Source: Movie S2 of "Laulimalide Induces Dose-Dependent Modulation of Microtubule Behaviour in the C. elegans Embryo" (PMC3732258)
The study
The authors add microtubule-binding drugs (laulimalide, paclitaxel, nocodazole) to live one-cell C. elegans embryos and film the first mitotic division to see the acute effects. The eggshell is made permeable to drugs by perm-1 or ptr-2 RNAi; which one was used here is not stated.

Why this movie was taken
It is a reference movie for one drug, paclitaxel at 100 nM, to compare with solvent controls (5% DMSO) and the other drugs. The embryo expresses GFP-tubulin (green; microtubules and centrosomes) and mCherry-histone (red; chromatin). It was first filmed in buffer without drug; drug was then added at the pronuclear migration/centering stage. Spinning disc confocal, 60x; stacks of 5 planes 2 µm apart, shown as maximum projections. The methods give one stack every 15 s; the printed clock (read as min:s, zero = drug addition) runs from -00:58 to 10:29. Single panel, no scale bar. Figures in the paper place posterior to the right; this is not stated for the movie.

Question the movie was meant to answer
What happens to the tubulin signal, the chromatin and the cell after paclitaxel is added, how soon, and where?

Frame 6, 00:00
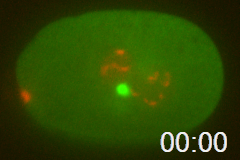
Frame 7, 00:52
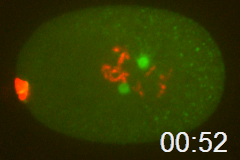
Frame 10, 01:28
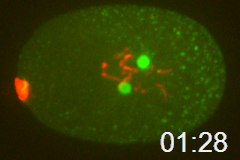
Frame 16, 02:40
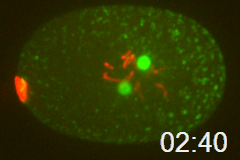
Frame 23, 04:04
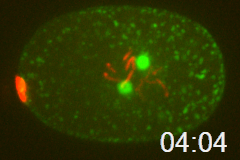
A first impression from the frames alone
Tubulin puncta appear first and densest in the posterior, and the anterior lags by minutes. Seen: at 00:52 puncta dot the posterior, mostly near its periphery, while the anterior is almost empty. The anterior fills gradually by about 04:04 and remains sparser. Known: the zygote is polarised at this stage. Inference: posterior cytoplasm or cortex may lower the threshold for drug-driven assembly, for example through polarity-dependent regulation of microtubule-associated proteins. Alternatives are faster drug entry at that end, an anterior cortex sealed by the polar body or shell contact, or tilt of the embryo in an 8 µm stack.

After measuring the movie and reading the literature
Drug-induced tubulin dots start at one end
In one worm egg treated with paclitaxel, bright tubulin dots appear first and brightest at the rear end, but no other treated egg in the paper clearly shows this, so uneven drug arrival or imaging is as yet a simpler explanation than cell polarity.

When paclitaxel reaches this one-cell worm embryo, tubulin gathers into small dots, first and brightest at the posterior. The cause could not be tested: drug entry was not imaged, and there is no second movie at this dose. The lead rests on one embryo.

In that embryo it is clear. At 00:52 there are 37 dots in the posterior end and 4 in a similar anterior area; at 01:28, 55 and 23; at 04:52, 43 and 35. Local contrast is about 3.6 times higher in the posterior at first and 1.7 times later. Before drug it was already 1.4-1.7 times higher, so only part of the difference is drug-induced. The gradient runs mainly along the long axis, leaning to the top, and the dots do not travel. The anterior is not empty for minutes: with a threshold scaled to local signal, its dots rise sixfold by 01:40. Brightness is what lags.

Does polarity cause it? Before drug, the anterior is about a fifth dimmer in both tubulin and red channels, and its edge is blurrier. Across six movies this end-to-end difference varies in size and sign, so it is more likely tilt or lighting than biology. Focus also shifts at drug addition. But optics are not enough: the nocodazole embryo has a larger brightness bias and no comparable contrast lead, and rim dots, in view even in a tilted cell, brighten sooner at the posterior. Uneven arrival of drug from a pipetted drop would explain the lead and its decline, but this is inference. Two facts speak against it: diffuse tubulin falls together at both ends, though focus confounds this, and perm-1 eggs have been called uniformly permeable.

The lead is absent in 2 of 2 other dot-forming movies: 1 uM laulimalide is denser at the anterior and 1 uM paclitaxel shows no posterior excess. Doses or drugs differ, and the latter resumes at 03:13. At the same dose, 0 of 2 separate embryos in the figures are clearly posterior-dense, but those are single stills at about 2:30, judged by eye. Three movies without a stabilising effect lack such dots.

The paper reports the aggregates, not their order. Fig 5B appears to show this embryo with the bias, unremarked. Fig 4 shows no effect at 50 nM and about 90% of embryos affected at 100 nM, so small differences in local drug level, or in local threshold, could matter at this dose. Carvalho et al. is the nearest method paper opened. No paper found reports a posterior lead.

I favour unequal exposure and imaging of one embryo (about 60%). A polarity-dependent threshold stays open at 12-15%.

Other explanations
1. Polarity lowers the assembly threshold in the posterior, about 15%. For: gradient nearly along the long axis; too large for optics alone; zygote polarised (established knowledge); no delay of the diffuse signal at the anterior. Against: not in S6 or S7, not in Fig 2A. These contrary cases differ in dose or drug, or are later than the strongest lead, so they do not exclude it.
2. Dots form away from asters, about 10%. For: S7, asters right and dots left. Against: in S2 the centrosomes are slightly posterior and dots are densest posterior.
3. Pure optics (tilt, depth), about 10%. For: dimmer and blurrier anterior, focus change. Against: rim heights, the S3 comparison.
4. Transport of dots to the posterior, under 3%: no net shift.
5. Bleaching, scaling or repeated frames, under 2%: both ends share every frame and its scaling.

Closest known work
Nearest opened: PMC3732258 (source): same aggregates and apparently the same embryo in Fig 5B; differs in not describing spatial order. What is left as new is only that order, in one embryo. PMC3173474 (Carvalho 2011, opened at passages): perm-1 permeabilisation for acute drug addition; calls perm-1 embryos uniformly permeable, and says laser puncture gives slow, spatially non-uniform entry; no paclitaxel gradient in the passages read. Not opened, abstracts only: PMC2194920 (taxol crystals that bind tubulin, not an embryo), PMC3080402 and PMC4154684 (microtubules acting on PAR polarity, no stabiliser). Reports that PAR proteins alter cortical microtubule behaviour are a lead from memory, not found in the searches.

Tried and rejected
Calling it an artefact outright: dropped, because optics alone are too small and unequal entry was not measured. Drift of dots. Anterior empty until 04:04. Rim dot counts as a tilt-proof test: contaminated by the cell edge, present before drug, so only heights are used. Median red background: coarse values, replaced by means with the same result. Automatic L/R ratios in S6 and S7 lose much area to asters, so those movies are judged mainly by viewing. Dot counts in the stills were not made; figure files are not readable in the sandbox. Six searches found no report of stabiliser-induced dots leading at one end of a zygote; absence is limited to open titles and abstracts.

